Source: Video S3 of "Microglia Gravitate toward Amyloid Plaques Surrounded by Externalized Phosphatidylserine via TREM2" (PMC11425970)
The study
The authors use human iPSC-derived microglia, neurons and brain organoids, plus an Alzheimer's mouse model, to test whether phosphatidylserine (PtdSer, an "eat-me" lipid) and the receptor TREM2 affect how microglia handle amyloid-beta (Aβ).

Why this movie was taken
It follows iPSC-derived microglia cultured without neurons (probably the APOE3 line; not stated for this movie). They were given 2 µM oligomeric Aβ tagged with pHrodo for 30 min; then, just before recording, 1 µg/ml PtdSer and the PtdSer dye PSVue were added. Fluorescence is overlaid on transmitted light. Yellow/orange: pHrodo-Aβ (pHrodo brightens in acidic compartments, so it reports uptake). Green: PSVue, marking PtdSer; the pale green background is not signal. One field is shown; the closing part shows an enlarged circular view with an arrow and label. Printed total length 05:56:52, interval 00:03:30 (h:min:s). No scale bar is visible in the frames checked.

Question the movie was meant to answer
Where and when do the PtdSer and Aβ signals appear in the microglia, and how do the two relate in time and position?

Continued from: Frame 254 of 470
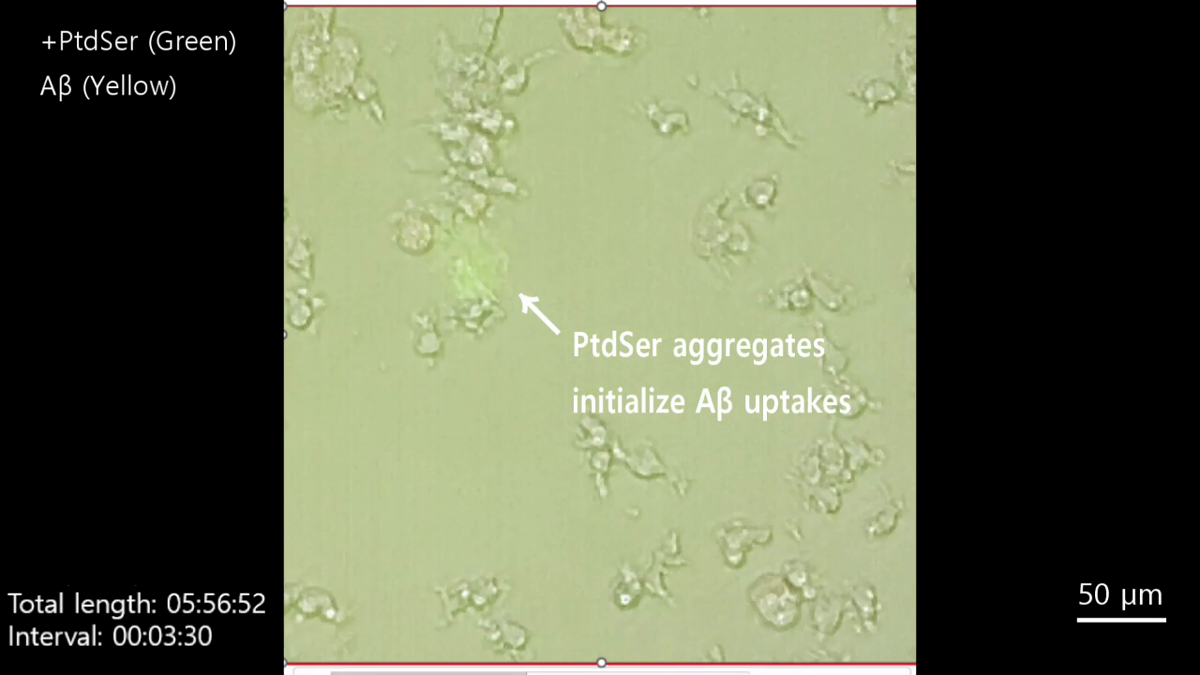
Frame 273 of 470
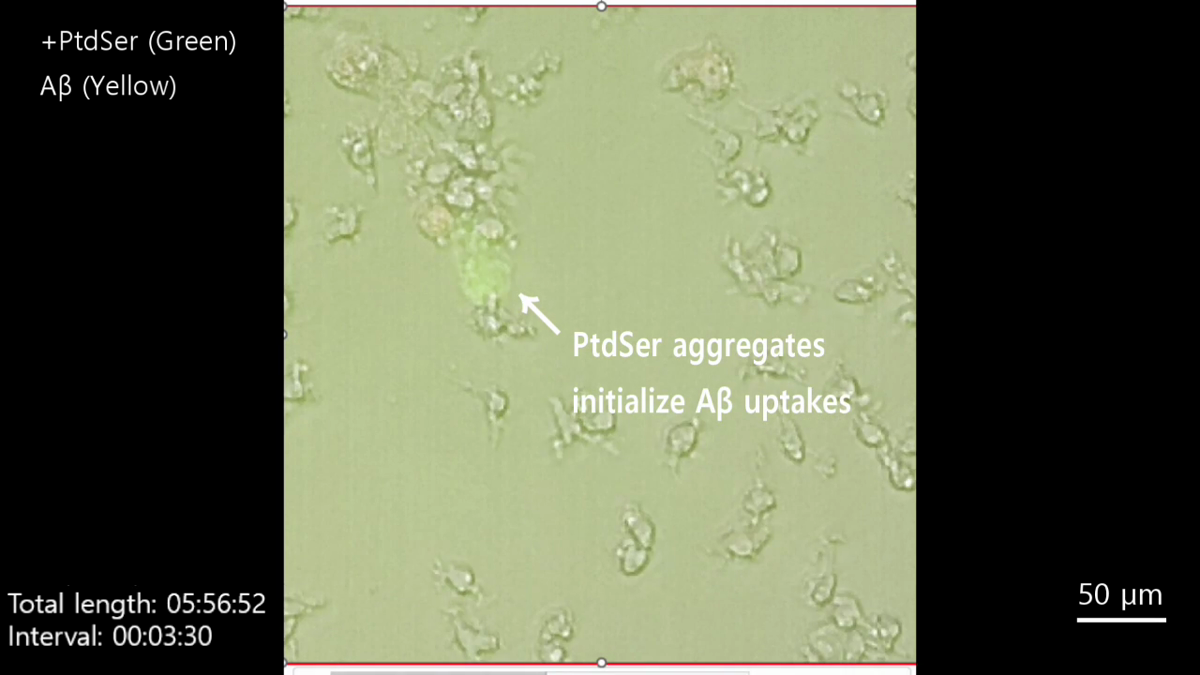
Acidified Aβ is building up in a microglial cell beside the PtdSer-rich material. The round, granular cell flanking the patch, faintly tinted before, brightens through two successive rearrangements, its total pHrodo-Aβ rising by about half. The tint fills much of the cell body, as expected if Aβ sits in many endosomes or lysosomes, though single vesicles cannot be resolved.

The link to this aggregate is still not exclusive. Similar pHrodo tint shows in a large cell at the far end of the crowd and in a separate cell roughly 165 µm away, neither visibly PSVue-positive. Earlier Aβ uptake, or PtdSer too sparse to see, could explain these.

Microglia now cap both ends of the patch, and PSVue is rounder and more compact, about 30 by 40 µm, with nearly the same total signal. They are probably drawing the lipid together, but a labelled cell rounding up would look similar. PSVue and pHrodo-Aβ remain adjacent, with no clear transfer of lipid into the Aβ-positive cell.

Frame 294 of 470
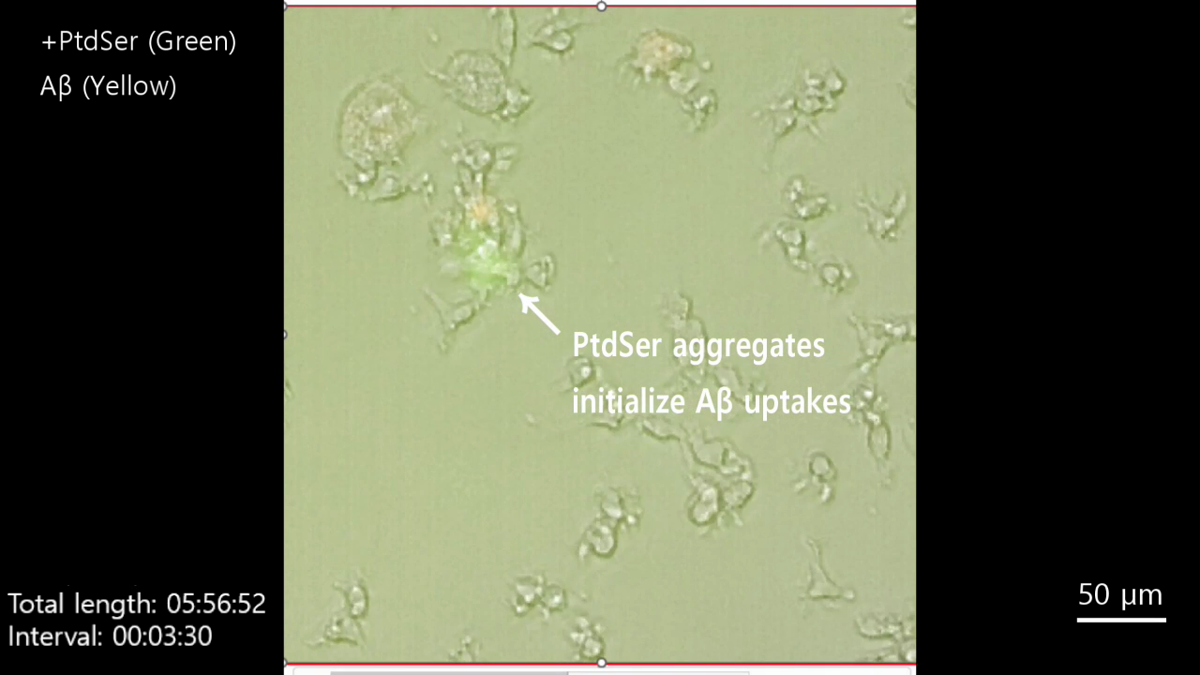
Microglia now close in on the PtdSer-rich material from several sides, and Aβ acidification strengthens right beside it. The long column of cells has broken up, but a tight group stays at the patch and sends processes around and over it. PSVue changes from a smooth oval to a brighter, streaky mass among these cell bodies. They are probably compressing, fragmenting or starting to engulf the lipid, although cells lying above or below it would look similar.

At the group's edge, pHrodo-Aβ tightens from a diffuse tint into a spot roughly 10–15 µm across and about twice as bright, touching the PSVue area. It moves only about 10 µm between pictures, so it is probably the same cell as before, with its Aβ-filled endosomes or lysosomes clustering and acidifying further.

PtdSer first, then Aβ nearby, fits the authors' label. Yet a cell about 150 µm away also carries clear pHrodo-Aβ without visible PSVue, and a large, granular cell some 50 µm across is faintly tinted, so contact with this aggregate is not evidently required.

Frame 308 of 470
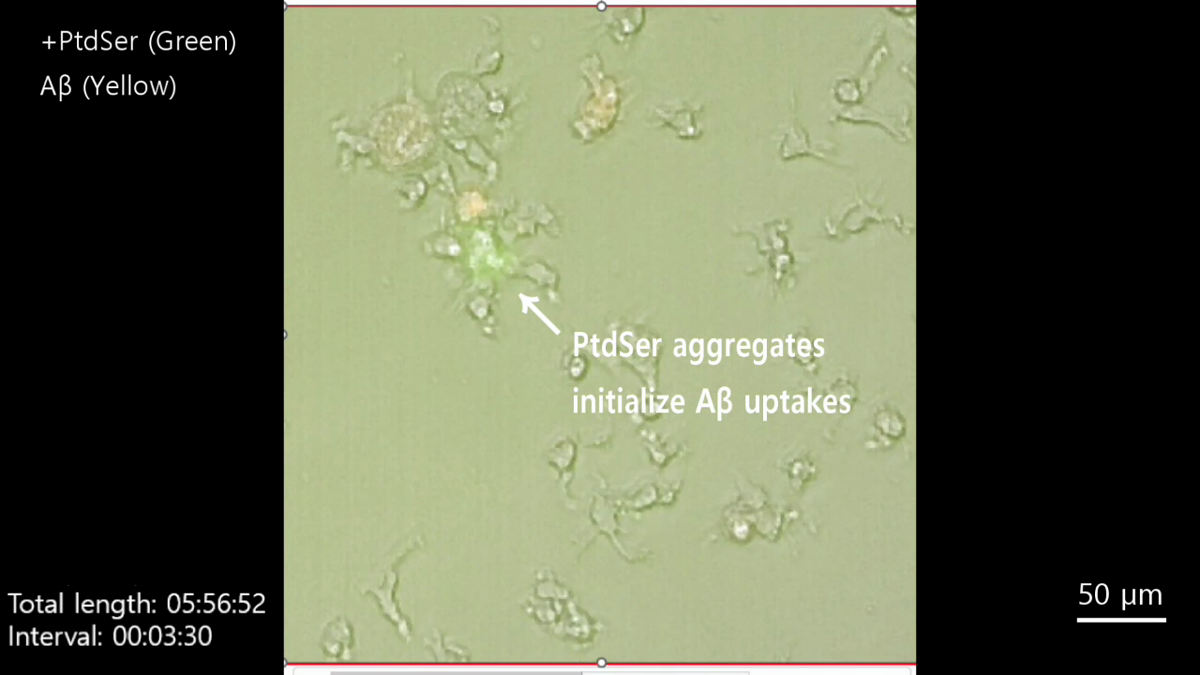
Some PtdSer now appears to sit on or in microglia, while Aβ stays in acidic compartments of the cell beside them. PSVue first outlines rounded, cell-sized bodies, then becomes a bright granular core about 35 µm wide with processes around it. That favours lipid coating or entering cells over loose aggregate, although a cluster of dying cells exposing PtdSer would look similar. Elongated cells at its margin are replaced by compact, ruffled ones, so contact remains dynamic.

The pHrodo-Aβ body holds its place against this core through both rearrangements, so it is probably the same cell. The two signals still adjoin without clearly merging, so PtdSer and Aβ are not shown sharing a compartment.

The other strongly Aβ-positive cell, if it is the same one, comes within about 60 µm of that body, then moves away again, keeping its Aβ and gaining no visible PSVue. Acidified Aβ therefore does not evidently immobilise microglia or hold them at the lipid.

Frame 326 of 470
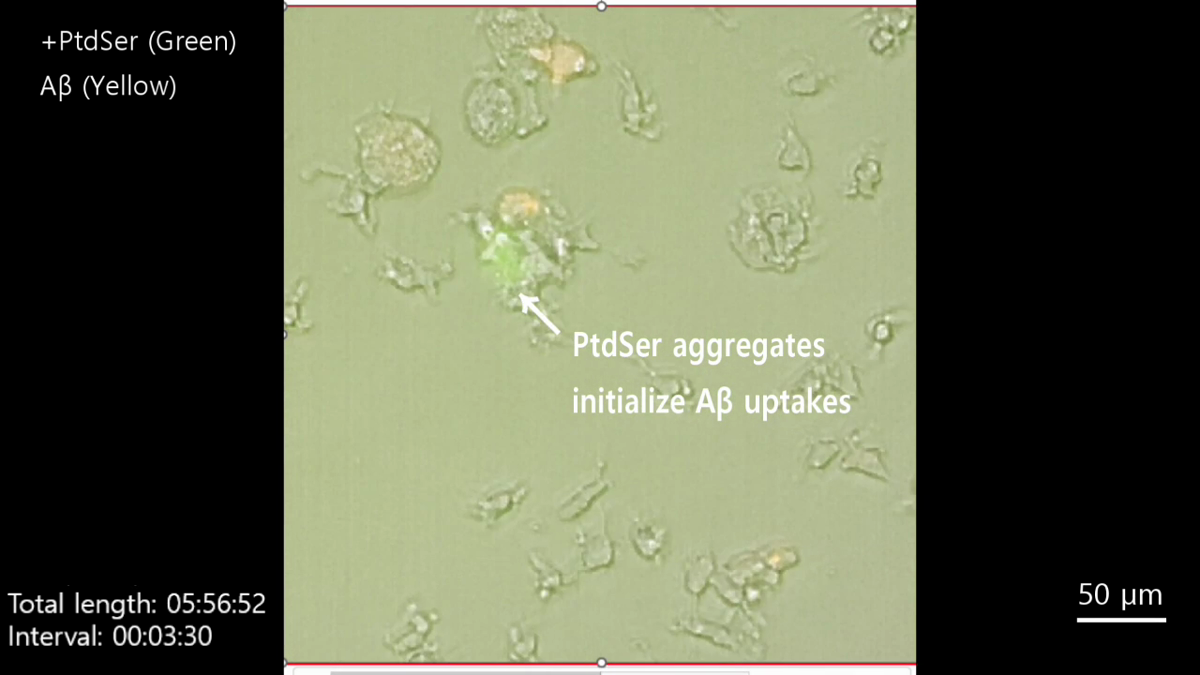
Microglia have consolidated around the PtdSer-rich core, and the Aβ-positive cell at its edge now carries a larger acidified load. The chain of cells that tied this group to the big granular cells has come apart, leaving a compact cluster about 60–70 µm across, so contact with the lipid is kept by a few cells while others leave. The pHrodo-Aβ area there widens from roughly 17 to 25 µm, as expected if more Aβ-containing endosomes acidify, although cell spreading would also enlarge it. PSVue loses its bright grains, becoming softer and confined to one side of the cluster; the lipid may be dispersed, engulfed or covered by cells. The two signals still abut without clearly merging.

Elsewhere, a small pHrodo-Aβ spot appears in a microglial cell about 225 µm away and persists through the next rearrangement, without visible PSVue. The other strongly Aβ-positive cell, if the same, has moved against a large granular one. Aβ acidification is thus spreading among cells, so this aggregate alone cannot explain it.

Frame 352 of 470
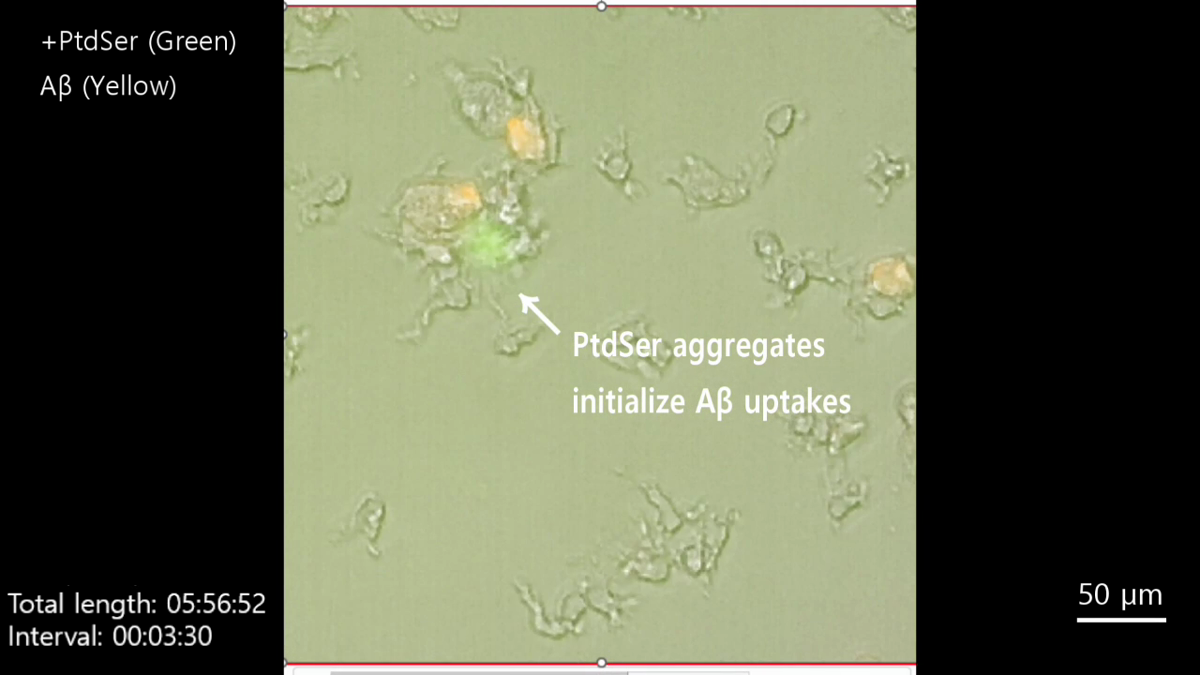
Microglia carrying acidified Aβ are converging on the PtdSer-rich core. The large granular cell, about 45 µm across and previously separate, now lies against the core, and the brighter second Aβ-positive cell has closed to within roughly 65 µm. The small Aβ-positive body first sits as a distinct round unit between core and granular cell, then appears as an intense pHrodo patch within that cell's outline. The larger cell may be engulfing it, fusing with it or simply overlapping it. Before that contact the body had narrowed to under 20 µm without losing total pHrodo, so its earlier widening reflected spreading on top of a real rise in acidified Aβ.

Refractile, spiky cells still work the core's opposite flank. PSVue frays slightly at its edge but keeps its strength and a width of about 25 µm, so the lipid is being held or reshaped and not visibly lost. It still adjoins pHrodo without clear merging.

Another strongly Aβ-positive cell enters from outside the field, about 225 µm away and without visible PSVue, so its Aβ probably acidified independently of this aggregate.

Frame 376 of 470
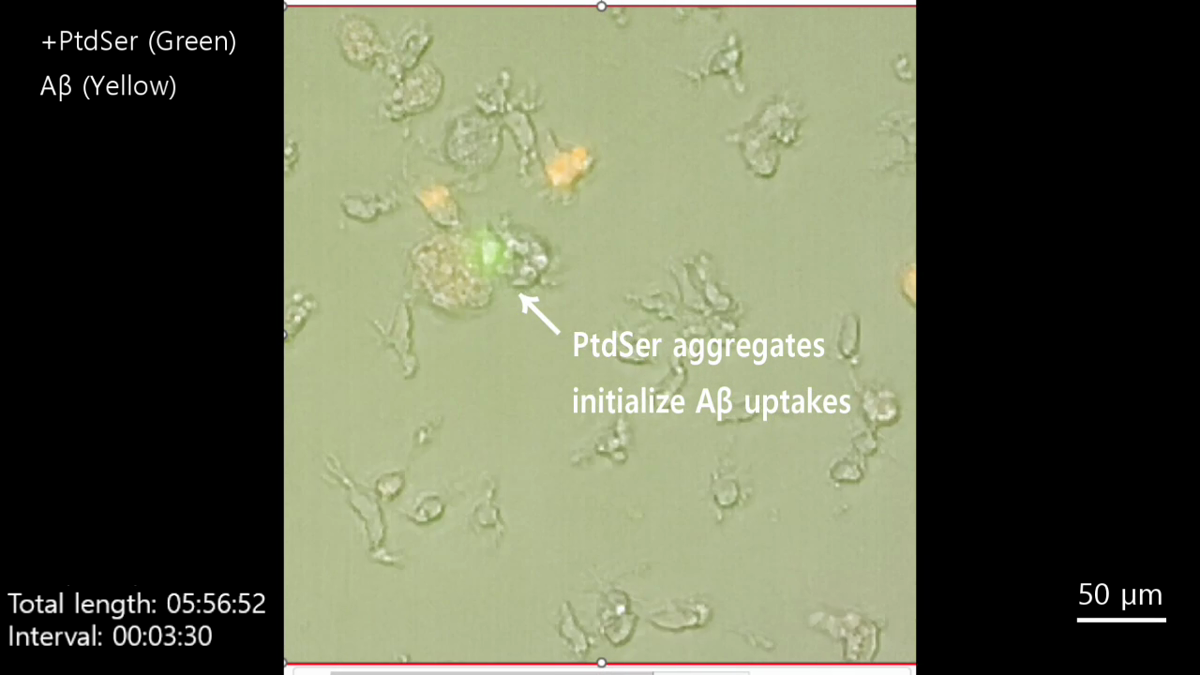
The PtdSer-rich material is now held between two microglia, and the one with acidified Aβ keeps the closest contact. The large granular cell stays pressed against one side through each rearrangement, while a refractile, vacuole-like cell about 30 µm across caps the other. PSVue remains a bright core about 25 µm wide with nearly constant total signal, so the lipid is retained, perhaps partly engulfed, but not visibly consumed. In the granular cell, faint pHrodo-Aβ is spread as fine grains, as expected for many acidic vesicles, but it was already tinted before reaching the core, and the signals still adjoin rather than clearly merge.

The small, intensely Aβ-positive body separates again and ends as one pole of an elongated cell touching the granular one. This makes overlap or contact more likely than the engulfment or fusion I suggested earlier.

The second strongly Aβ-positive cell rounds into a smooth disc, then becomes spiky again, arguing against terminal rounding. It leaves its granular partner, remains about 65 µm from the core and gains no visible PSVue, so a heavy Aβ load still does not require contact with this aggregate.

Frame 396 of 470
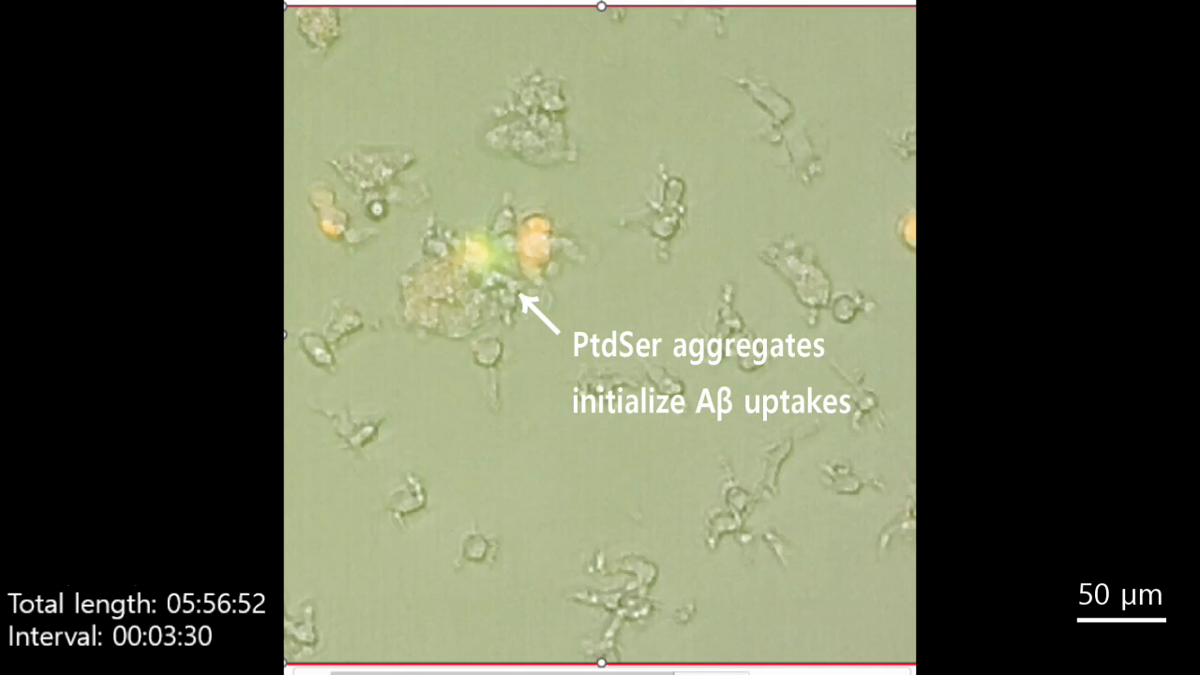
Microglia already loaded with acidified Aβ now converge on the PtdSer-rich core, and for the first time the two signals overlap. The second strongly Aβ-positive cell, which had stayed about 65 µm away, closes in and ends with its body about 25 µm from the core's centre, while the smaller Aβ-positive body also settles against it. Through two rearrangements PSVue and pHrodo-Aβ only adjoin. In the latest one the smaller body is no longer separate, and a merged spot roughly 15–20 µm wide covers one side of the core.

Most likely that cell has moved onto the lipid and is spreading over or engulfing it, though cells stacked in depth would look the same, so a shared lysosome is not shown. Its Aβ had acidified before the merger, so the overlap need not mean new uptake there.

The large granular cell keeps its contact, and unlabelled cells around the core keep changing, so the lipid still probably attracts or retains microglia. Another Aβ-positive cell, now roughly 90 µm away, has no visible PSVue.

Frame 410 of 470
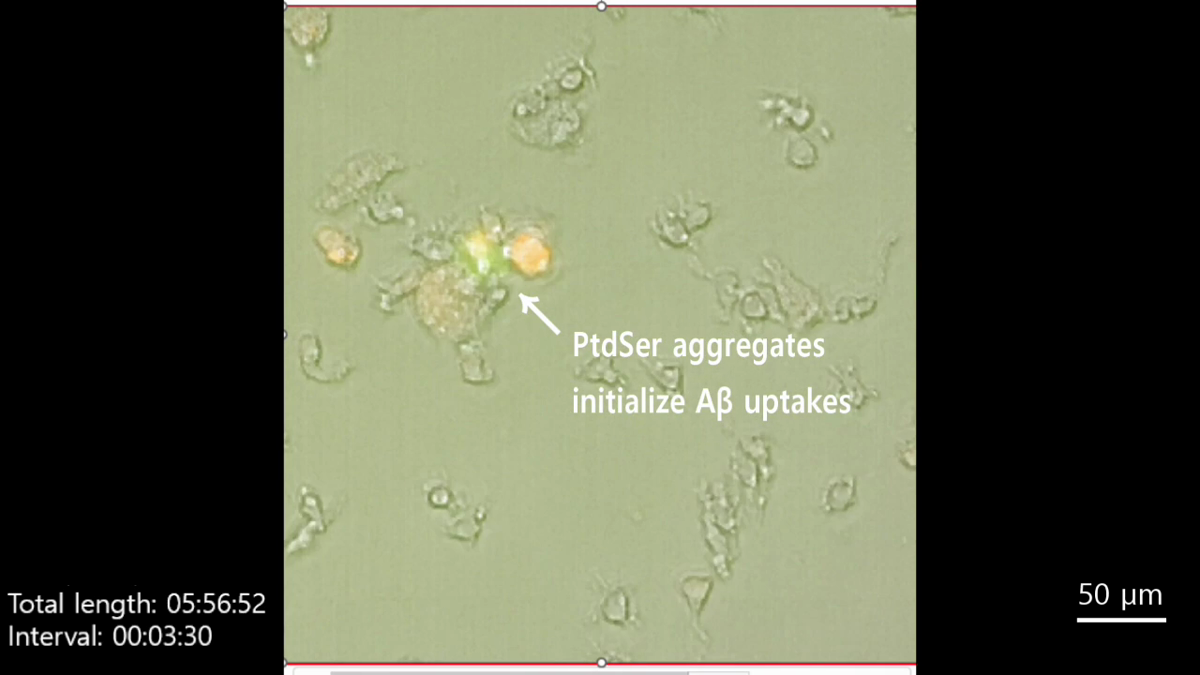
Acidified Aβ and PtdSer stay together in the core through two more rearrangements, so their overlap is probably more than a passing cell crossing the lipid. The merged spot first becomes compact, about 15–20 µm wide and near the core's centre. It then turns patchier, with the overlap mostly on one side and PSVue extending beyond it. Microglia may be engulfing or breaking up lipid while carrying Aβ-filled lysosomes, but stacked cells would still look the same and no shared vesicle is resolved.

The neighbouring strongly Aβ-positive cell rounds up and presses closer, its pHrodo remaining a separate, intense body, so close contact has not merged its load with the lipid. The large granular cell rounds into a smooth disc, then becomes irregular again without leaving, which fits reversible remodelling.

Another Aβ-positive cell, roughly 80 µm away, changes shape repeatedly and keeps its pHrodo without visible PSVue. The core therefore remains a local meeting point for PtdSer and Aβ, not the only place where Aβ acidifies.

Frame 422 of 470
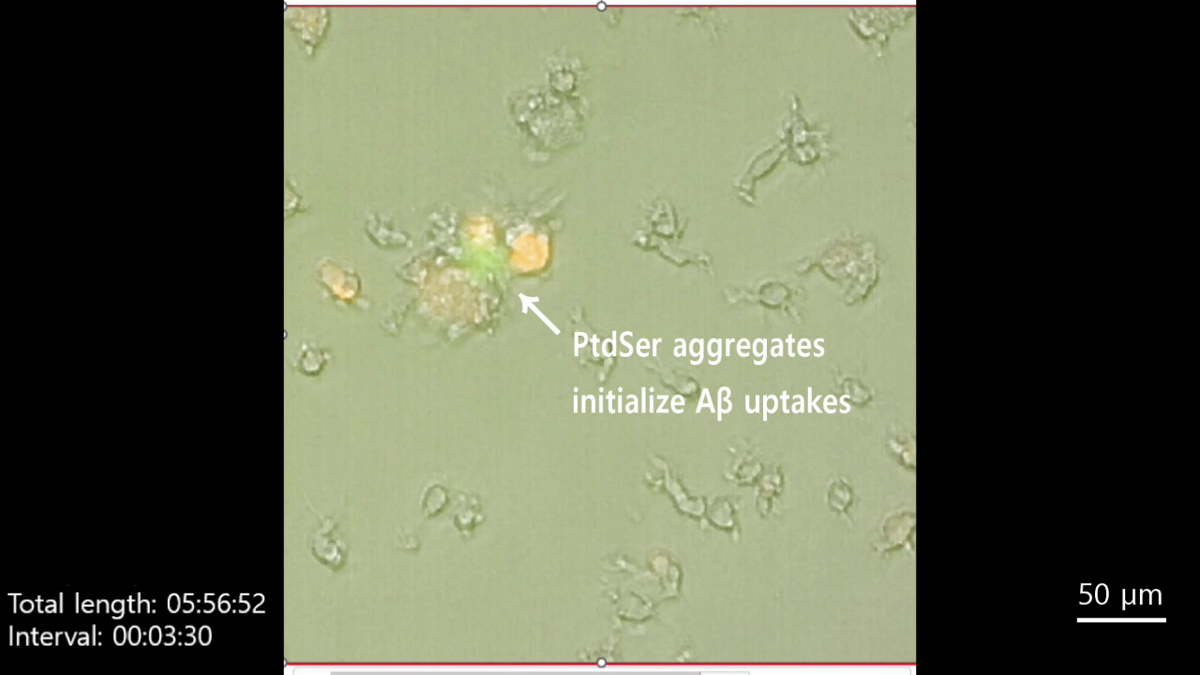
Acidified Aβ and PtdSer separate again in the core, so the cell carrying the Aβ has probably shifted across the lipid and not merged its load with it. In a single rearrangement the mixed spot resolves into a rounded pHrodo-Aβ body about 17 µm across, with a softer PSVue patch beside it and at most slight blending at their border. This weakens my earlier reading that the overlap was more than a passing crossing. Lipid degradation or dispersal could also reduce overlap, but PSVue remains nearby, so displacement is simpler.

The intensely Aβ-positive neighbour stays pressed against the core, and the large granular cell spreads a ruffled margin while keeping its fine pHrodo grains. PtdSer is thus enclosed by three Aβ-loaded bodies, consistent with retention at the lipid or shared handling of it. The Aβ-positive cell roughly 80 µm away concentrates its pHrodo toward one end, probably by clustering lysosomes, still without visible PSVue.

